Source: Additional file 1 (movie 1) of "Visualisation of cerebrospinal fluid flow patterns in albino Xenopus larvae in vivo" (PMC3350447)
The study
The authors inject small polystyrene beads into the brain ventricles of living, anaesthetised albino Xenopus laevis larvae, whose skin and brain are nearly transparent, and film the beads to follow how cerebrospinal fluid (CSF) moves.

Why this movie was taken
It records beads shortly after injection into the fourth ventricle of an untreated stage 47 larva, in the region where the cerebral aqueduct meets the third ventricle. Single panel, dorsal view through the intact head; anterior is probably at the top, as stated for other figures. There is no fluorescent label: the beads, which appear as small bright specks, are passive tracers of the fluid. Standard beads were 3.1 or 5.8 µm across; which size was used here is not stated. No structures are labelled and there is no scale bar. The printed clock runs from 16:14:52 to 16:14:57 (about 5.3 s, 158 frames); the date and "2H" are recorder overlays.

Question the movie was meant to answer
How do the beads move, and along what paths, between the cerebral aqueduct and the third ventricle?

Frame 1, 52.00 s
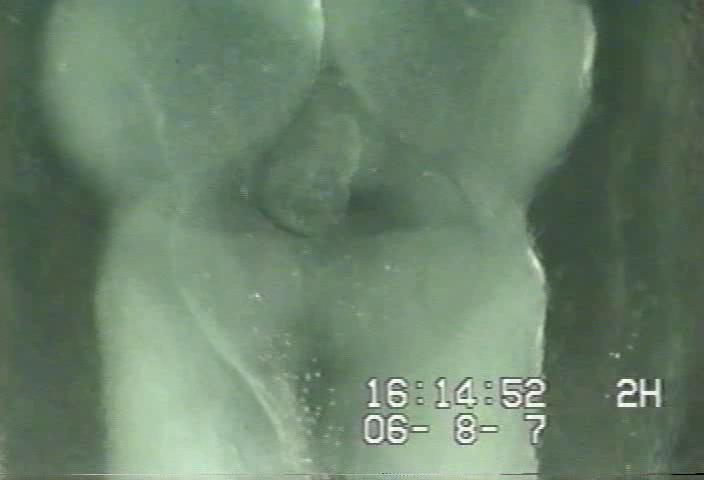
The larva's brain is a continuous set of fluid-filled ventricles. The fourth ventricle in the hindbrain connects through the cerebral aqueduct of the midbrain to the third ventricle and then to the paired lateral ventricles of the forebrain. Motile cilia on the ependymal cells stir the fluid; in Xenopus tadpoles at stage 46, removing the heart left CSF direction and speed unchanged (PMC7731788), so cilia are the leading candidate driver here. The injected beads are passive tracers, so their paths will show whether fluid crosses the aqueduct–third ventricle junction one way, back and forth, or in separate streams.

With anterior up, the paired rounded lobes are probably the telencephalic hemispheres. The textured oval body behind and between them is probably the forebrain choroid plexus, which forms at the boundary between lateral and third ventricles (PMC3848805). The broad chamber just behind it would then be the third ventricle, narrowing backward into the aqueduct.

Beads have already travelled forward from the fourth ventricle: they crowd along the caudal midline, around a dark gap that is probably the aqueduct lumen, while only scattered specks lie farther forward. This uneven distribution fits tracer still arriving from behind, though injection pressure may have carried some beads there. A single frame cannot show direction, speed or what drives the flow.

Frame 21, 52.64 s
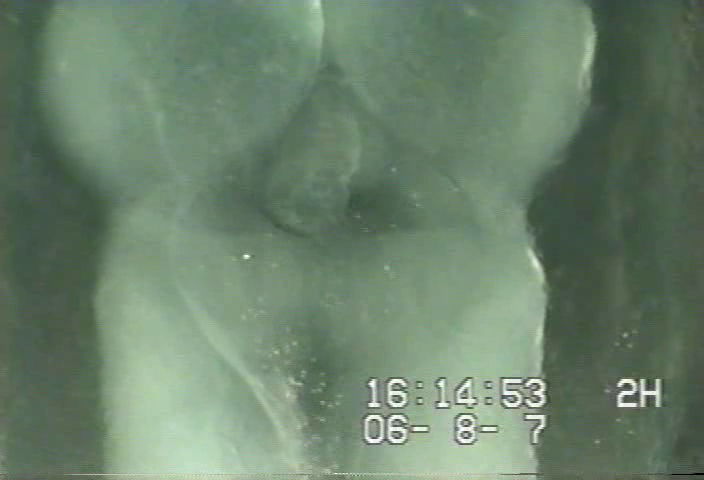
CSF is already circulating at this junction, running forward on one side of the midline and backward on the other. On the inflow side it carries beads steadily forward, at first outward, away from the crowded aqueduct region. The brightest bead advances without reversing, while beads along the edge of the crowd move the same way but more slowly.

Ahead of it the fluid turns: a fainter bead sweeps inward toward the rear of the oval body, taking longer steps as it goes. Across the midline another emerges near that body's rear edge and curves outward and backward, and one farther back runs straight backward about as fast as the brightest bead runs forward. Opposite motion at the same moment, with the brain outline still, excludes a uniform plug, larval movement or one shared pulse. It fits continuous local driving, probably by ependymal cilia, although residual injection pressure could contribute.

A bright bead beside the return stream barely moves, so it probably lies in slower fluid or at another depth. Specks beyond the brain's edge also drift forward; bath drift in one direction could not produce these opposing paths.

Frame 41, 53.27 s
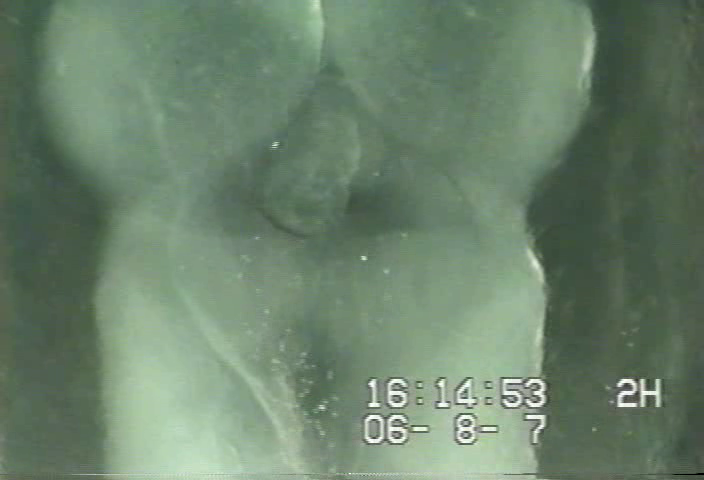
CSF on the inflow side is turning inward behind the oval body. The brightest bead of that stream stops moving forward, bends toward the midline and takes steps several times longer as it approaches the rear of that body. One tracer therefore links forward flow to the crossing.

Across the midline beads keep running backward; a bright one appears just behind the oval body and follows them. Farther back, a faint cluster of tracers drifts from the return side across the midline to the inflow side and then forward. This looks like the closing limb of a gyre, with fluid going round rather than simply passing through. Beads in the aqueduct lumen still travel forward, and one close to the wall moves much more slowly.

A further tracer comes from the forebrain: a bead appears in the cleft between the hemispheres and moves backward to the flank of the oval body, brightening there. Lateral-ventricle fluid is therefore probably draining back into the third ventricle. These paths, running in several directions at once, are hard to explain by a heartbeat pulse. Cilia beating in different directions on facing walls could produce them, although forward inflow could also force a return current; no cilia are visible.

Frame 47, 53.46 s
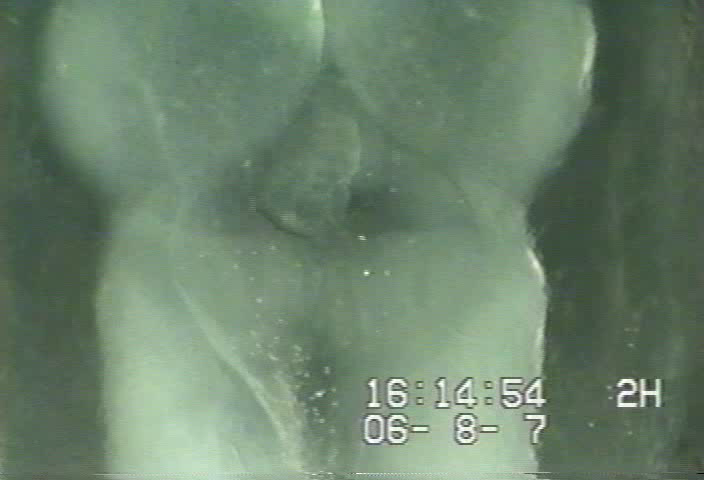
The return stream persists, and CSF feeds into it around the back of the oval body. A second bright bead appears at that body's caudal edge and sweeps outward and backward across the midline toward the track of the first return bead. It starts two to three times faster than that bead and slows as it comes round, which fits fluid leaving a faster or narrower passage, although a change of depth could also alter its apparent speed.

On the inflow side the tracer that came from between the hemispheres runs backward along the oval body's flank, quickening toward that body's caudal end. Another, closer to the body, moves inward along its rear margin. The crossing is thus supplied from the forebrain side as well as from the aqueduct.

Meanwhile the first return bead keeps moving backward in small, even steps, while a bright bead in the aqueduct lumen still advances. Tracers returning in succession strengthen the case for organised counterflow, probably cilia-driven, over a brief pulse. The nearly stationary bead shifts backward only minimally as its moving neighbour draws level, so it is probably in slow fluid or at another depth.

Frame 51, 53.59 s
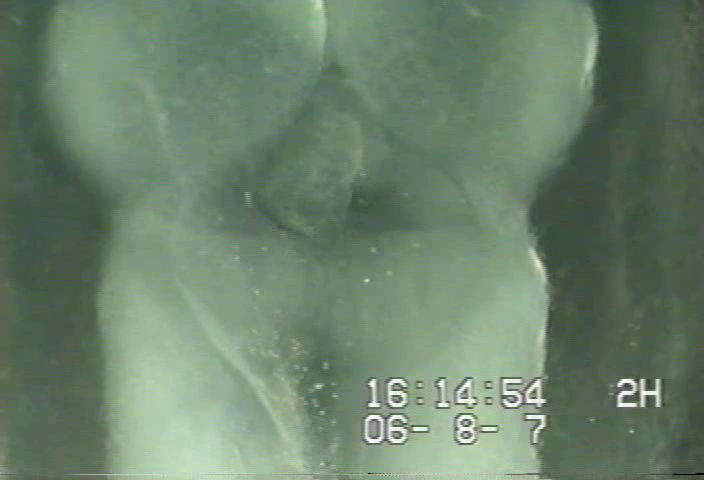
CSF from the oval body's flank now turns into the crossing. The tracer that had run backward along that flank bends inward around the caudal end and continues toward the midline until it merges with a faint smear there. It directly shows the route: back along the flank, then behind the oval body.

A second, brighter bead follows it backward along the same flank, speeding up as it nears the caudal end and ending up faster than either return bead. Successive tracers on one path point to a lasting current, not an isolated surge. Flow on this side therefore includes backward fluid beside the oval body as well as forward inflow from the aqueduct.

The second return bead keeps moving backward and outward but slows, until its backward steps match those of the first. This fits fast fluid spreading into a wider, slower space, although both beads dim and may be changing depth. Beads in the aqueduct lumen still move forward, so the counterflow persists.

Acceleration and slowing at different places at once point to a spatially patterned current, probably cilia-driven, rather than one pressure pulse.

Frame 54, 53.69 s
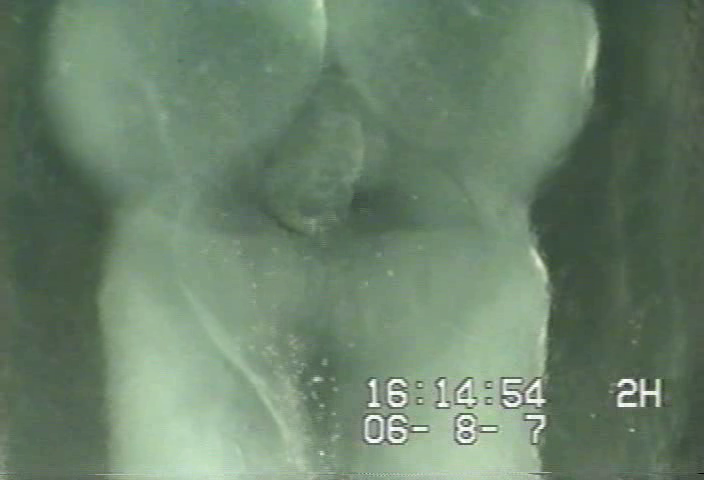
CSF along the oval body's flank is turning toward the midline. The bright bead there keeps running backward while shifting inward and fading as it nears that body's caudal end. A bright smear is growing at that caudal edge at the same time. Because both are visible together at first, the smear is not this bead; it probably holds the tracer that preceded it down the flank, perhaps with others rising into view. The route is therefore supported by a succession of beads.

Meanwhile, beads in the aqueduct lumen and beside the crowded side still creep forward, several times slower than the flank bead. Slow inflow coexists with a fast local stream, probably where cilia are especially effective or the passage narrows; fluid conservation favours fast flow in narrow spaces.

Across the midline, the first return bead fades from view, probably by changing depth, so its path beyond here is unknown. The second shifts only slightly. The whole head shifts slightly sideways at this time, but far less than the flank bead moves, so the turn is real flow.

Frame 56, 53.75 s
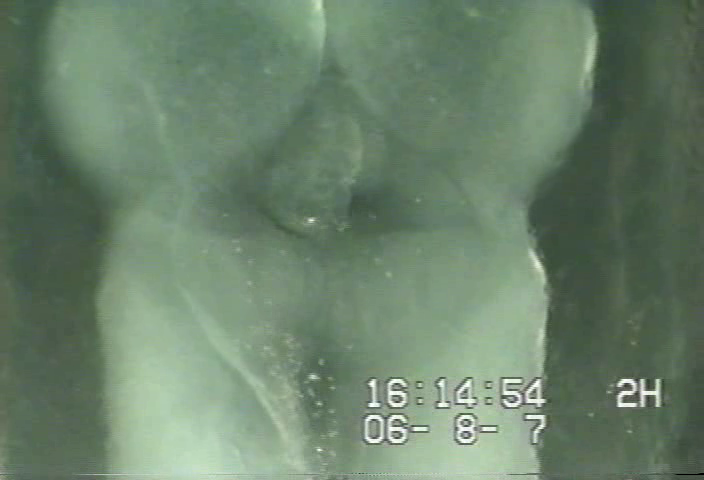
CSF is still being carried across the midline behind the oval body and into the backward return stream. A faint, streaked bead emerges from the smear at that body's caudal edge and moves outward, then slightly backward, along much the same course as the second return bead. Its later step is shorter, so it appears to slow on entering the wider space beyond. This repeats the fast-then-slow pattern and fits a persistent turning current, probably maintained by cilia.

The smear therefore held at least two tracers. A brighter one now stays almost fixed at the caudal edge while the fainter one moves past. It may be lodged against tissue or in slow fluid near a wall. The streaked bead is probably one of those that ran down the flank, but it cannot be followed unbroken through the smear.

The brightest aqueduct bead creeps forward only slightly, little more than the small shift of the whole brain, so this interval says little about inflow.

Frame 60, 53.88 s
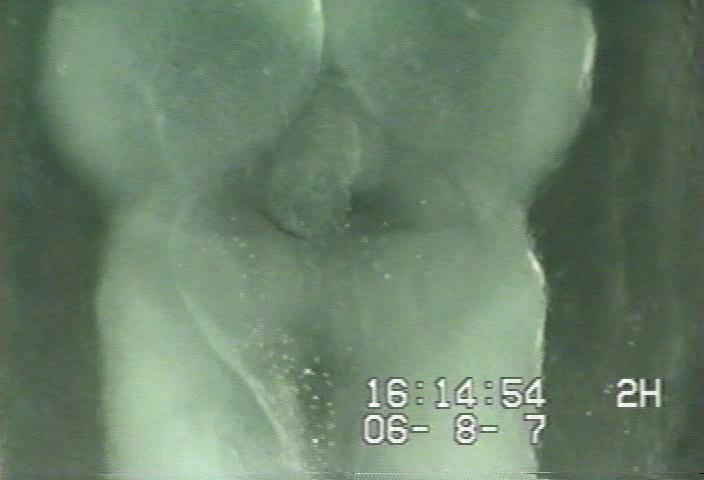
CSF inflow through the aqueduct continues while the return stream carries tracers across the midline. The brightest bead in the aqueduct lumen and one behind it both advance, although the brain and the nearly stationary bead shift slightly the other way, so this is real movement relative to tissue. On the same side, a loose file of beads in front of the crowd moves forward by similar small steps and drifts outward. Forward flow therefore extends beyond the lumen.

Behind the oval body, the faint streaked bead probably continues outward and backward, then slows. Several separate specks now lie beyond it, consistent with fluid spreading into a wider space, but not all can be traced. Persistent opposite flows still favour steady driving, probably by cilia.

The bright bead at the caudal edge fades almost in place, weakening my suggestion that it was lodged there. It probably changed depth, although video persistence could leave a fading afterimage of a bead already gone.

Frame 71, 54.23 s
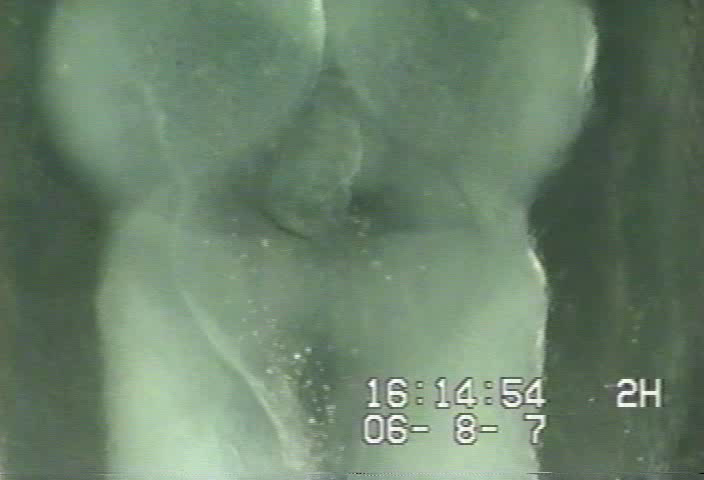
CSF crossing behind the oval body loses speed as it joins the return stream. One bead moves outward and backward from that body's caudal edge in progressively shorter steps, slowing about fivefold until it roughly matches a bead farther out that drifts backward steadily. Deceleration beside constant motion, while the brightest aqueduct bead still advances evenly, fits a jet spreading into slower fluid better than a pulse affecting the whole ventricle. The slowing bead flares and then dims almost in place, probably by crossing the focal plane, so some of its slowing could be motion in depth.

A second bead leaving the same edge moves outward, then appears to curl slightly forward instead of following the first. This could be a small eddy beside the jet, as expected where opposing streams shear past each other, but nearby specks make its identity uncertain. The sustained counterflow still suggests ciliary driving, though forced recirculation from the inflow remains possible.

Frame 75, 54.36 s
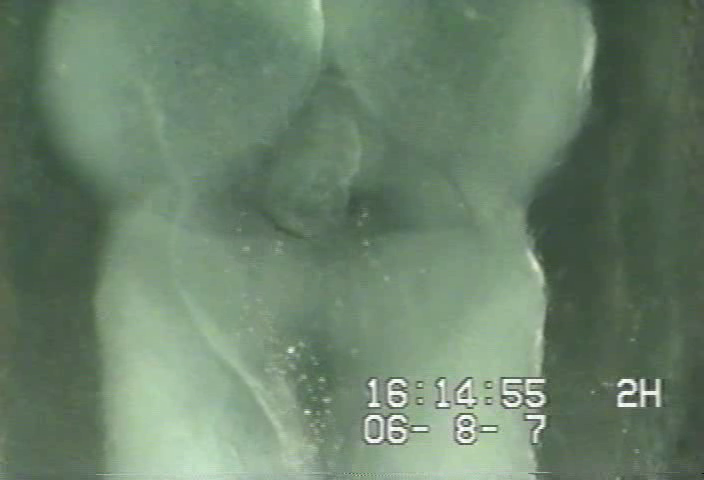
CSF behind the oval body now appears to divide after crossing the midline, with part joining the return stream and part turning forward. Two specks lie close together on the far side of that body's caudal edge. The rear one moves backward and slightly outward in fairly even steps. The front one, a small flaring cluster, drifts forward and outward. This strengthens the earlier hint of a curl, and fits an eddy beside the oval body or a branch running forward past it toward the lateral ventricle of that side. The cluster changes shape, however, so it may contain several beads at different depths.

On the inflow side, another bead travels inward and slightly backward toward the rear of the oval body, directly supporting the cross-midline feed. Meanwhile the brightest aqueduct bead continues forward and outward.

These simultaneous, differently directed paths favour spatially organised driving, probably by cilia, though the walls could also deflect inflow this way. The slowed return bead fades from view, so its onward route remains unknown.

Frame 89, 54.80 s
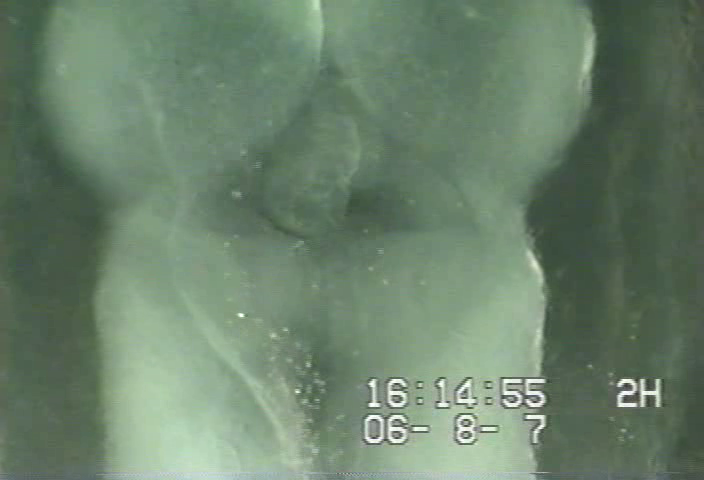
CSF that entered from the aqueduct is now being drawn across the midline, accelerating as it nears the rear of the oval body. One bead, followed forward from the aqueduct since the first frames, turns inward ahead of the crowd and then takes larger and larger steps, more than tripling its speed before it streaks at that body's caudal edge. A single tracer thus joins inflow, turn and crossing. The speed-up fits fluid converging on a narrower or more strongly driven passage, probably a ciliated one.

Farther back, a fainter bead moves from the midline toward the inflow side and then forward, on the inner edge of the turning stream. It fits the closing limb of a gyre.

Beside the oval body, a bright bead first runs backward along the flank, then turns outward and slows. Two others behind it run backward too, so fluid from the forebrain both feeds the crossing and partly peels away from it.

Beyond the midline, another streaked bead moves outward and then slows, and the forward-drifting cluster goes on before fading. The brightest aqueduct bead still advances, arguing against a ventricle-wide pulse. A second bright bead flares ahead of the crowd, probably by rising into focus.

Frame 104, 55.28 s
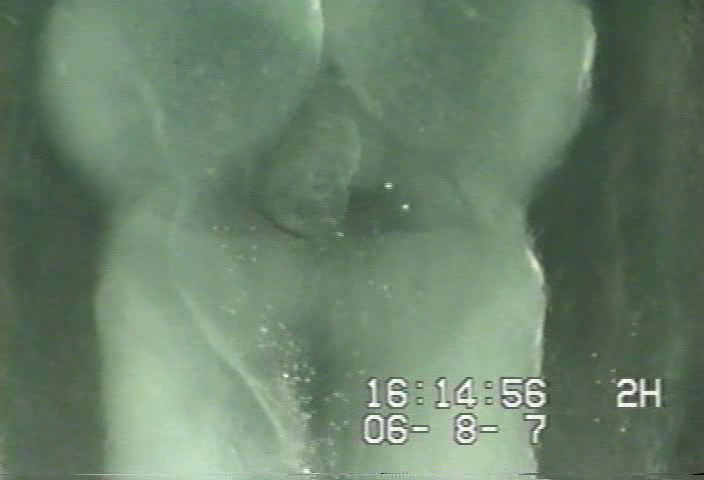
CSF is now carrying one tracer through the whole arc. The bead that came from the aqueduct passes behind the oval body, emerges on the far side and curves backward into the return stream, slowing as it goes. Meanwhile the fainter inner bead runs forward beside the midline, bends inward and joins the crossing from behind. Together they show a recirculating gyre in the third ventricle, although no one bead makes a full circuit.

On the inflow side, the bright flank bead that had come backward now moves forward and outward in fairly even steps until it fades, so the same tracer has turned back toward the forebrain. Two beads closer to the oval body keep running backward toward its caudal end. Forward and backward lanes therefore lie side by side.

In the aqueduct, the brightest bead still advances evenly, while a bead at the outer edge ahead of it slows almost to a stop.

Two bright beads appear in the dark space beside the oval body, on the return side. The rear one brightens while moving outward and slightly backward, probably rising into focus; the other appears too late to trace. Steady, spatially distinct streams still favour ciliary driving, although walls could also steer them.

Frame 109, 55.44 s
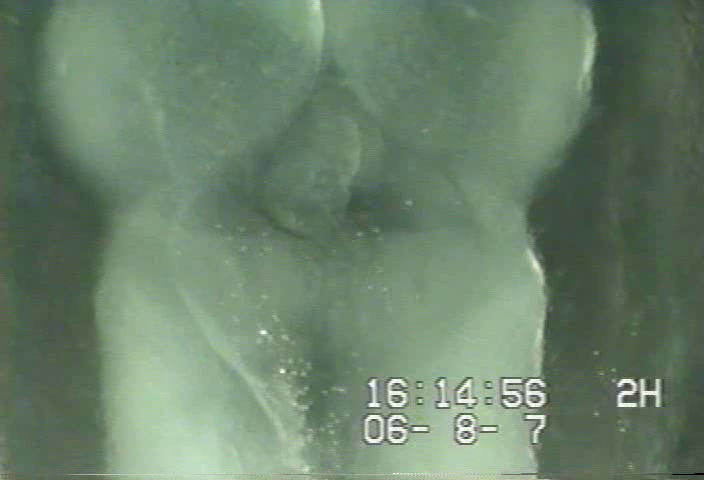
CSF on the return side of the oval body is now running forward, while fluid just behind that body still crosses the midline outward and slightly backward. Both bright beads in the dark space creep forward, the front one faster and soon fading, probably leaving the focal plane. The rear bead had been moving outward and slightly backward, so this one tracer has turned. Earlier beads took the same backward, outward, then forward path here, which makes a standing eddy beside the oval body more likely than a chance change of depth. Some of this fluid may go on toward the lateral ventricle.

At the body's caudal edge, another bead brightens while moving outward and slightly backward, faster than the aqueduct bead, then breaks up among fainter specks and cannot be followed securely. Farther back, return beads barely shift, consistent with slow fluid beyond the jet.

The brightest aqueduct bead continues forward and outward, but the one ahead of the crowd nearly stalls. Such local differences again fit spatially patterned driving, probably ciliary, with walls helping to divide the flow.

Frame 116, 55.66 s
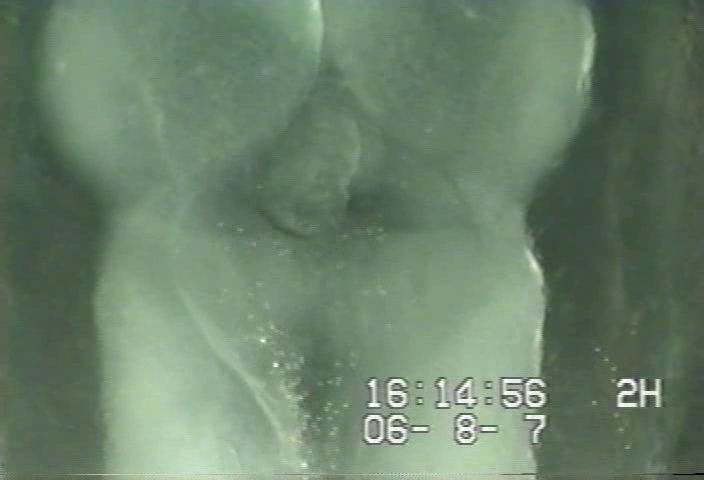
CSF on the inflow side is turning back at the outer edge of the stream, just ahead of the crowded aqueduct. The bright bead there had been carried forward through the aqueduct for more than two seconds before it slowed and stalled. It now drifts backward and dims, with steps that lengthen toward the end of the interval. Just behind it, the brightest aqueduct bead still moves forward and outward at its usual pace, so the two converge. A fainter bead near it at the same edge had also stalled and slipped backward shortly before, so this is probably a regular backward lane near the wall.

Because these neighbours move in opposite directions while the brain holds still, a ventricle-wide pulse or bath drift cannot explain the reversal. The bead has probably entered a small eddy or sunk into a backward-moving layer. Patterned ciliary driving or deflection by the walls could produce either.

Across the midline, the rear of the two beads beside the oval body keeps turning forward, faster than before, and fades. At that body's caudal edge another bead slows and begins to curl forward, so part of the crossing leaves the return stream there.

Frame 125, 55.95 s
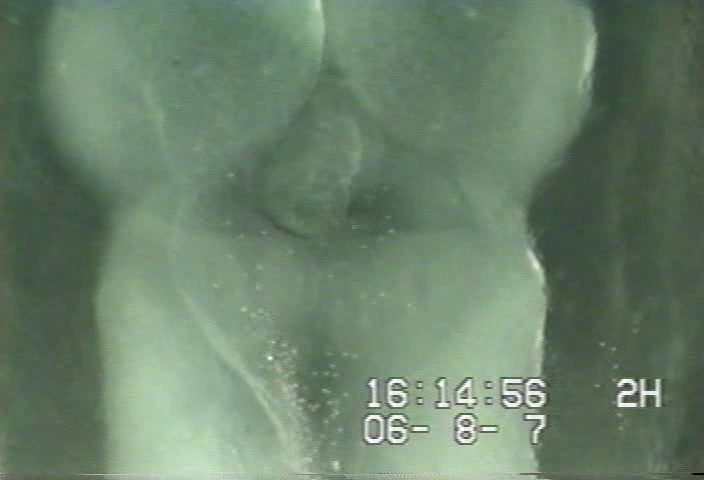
CSF inflow on the crowded side continues at its usual pace, while the far side of the midline stays slow. The brightest aqueduct bead still advances forward and outward, and the loose group ahead of it appears to shift forward too. The bead that had turned back fades from view early in this interval. It probably left the focal plane, and I cannot tell an eddy from a deeper backward layer.

Across the midline, one bead creeps outward from beside the oval body's caudal edge with almost no backward motion, while another just ahead of it curls forward and fades. Farther back, a bead drifts backward, and one closer to the midline also drifts inward, as a recirculating stream would bend. These fit fluid that has lost speed beyond the jet, rather than a renewed pulse.

Beside the oval body on the inflow side, a bead moves backward and inward along the flank, brightening as it comes. It belongs to the current that feeds the crossing from the forebrain side. Specks beyond the head again drift forward, but a shared bath drift would not explain the opposing paths inside. Steady ciliary driving remains likely but unproven.

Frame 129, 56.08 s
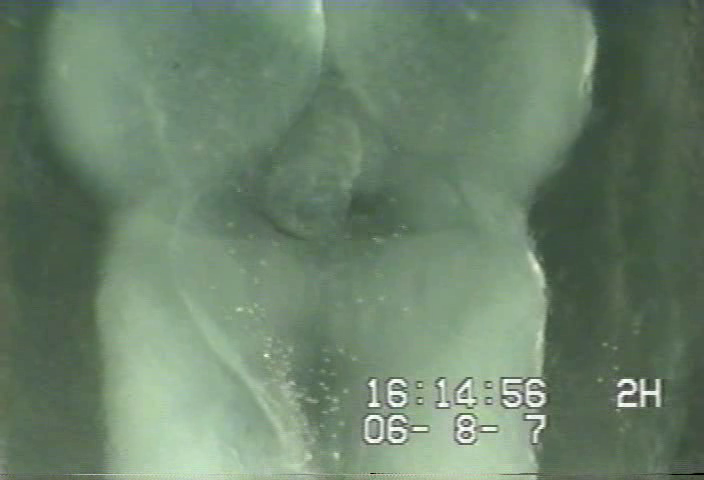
CSF is again crossing briskly behind the oval body and joining the backward return stream. A bead leaving that body's caudal edge sweeps outward and backward, covering several times the distance of the brightest aqueduct bead, which still advances forward and outward at its usual slow pace. A second, slightly farther forward, follows a parallel course but slows toward the end. Between their paths, a third moves only slowly outward, so fast and slow fluid, perhaps at different depths, lie close together. That argues against a pulse affecting the whole crossing.

On the inflow side, the bright bead beside the oval body keeps moving backward and inward, quickening later in the interval, as expected of the current turning behind that body.

Farther back across the midline, beads creep backward, and the innermost also moves inward. That bead left the crossing well over a second earlier, ran backward, slowed and is now bending toward the midline, which is the path a recirculating stream would take. No tracer has completed the loop. Ciliary driving with steering by the walls remains the likely explanation.

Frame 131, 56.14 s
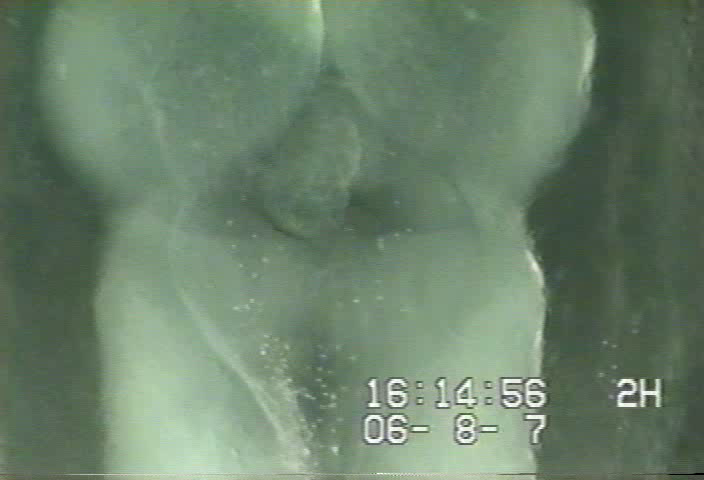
CSF beyond the crossing is losing speed, with little other change over this very short interval. The farthest-forward of the beads near the oval body's caudal edge keeps drifting outward and slightly backward. The bead that had swept ahead still moves backward and outward, but at roughly half its previous speed, and looks drawn out; the one between them creeps outward. Fast flow is giving way to slower motion, as expected where a jet meets slower fluid, though a change of depth could also shorten its apparent path. A faint streak appears closer to the caudal edge, probably another tracer entering the crossing, but its path cannot be traced.

Farther back, the innermost return bead moves toward the midline more than the tissue shifts, while its outer neighbours hardly move relative to the brain. This continues the inward bend of the return stream. The brightest aqueduct bead dims with only a small advance, so this interval does not test what drives the flow.

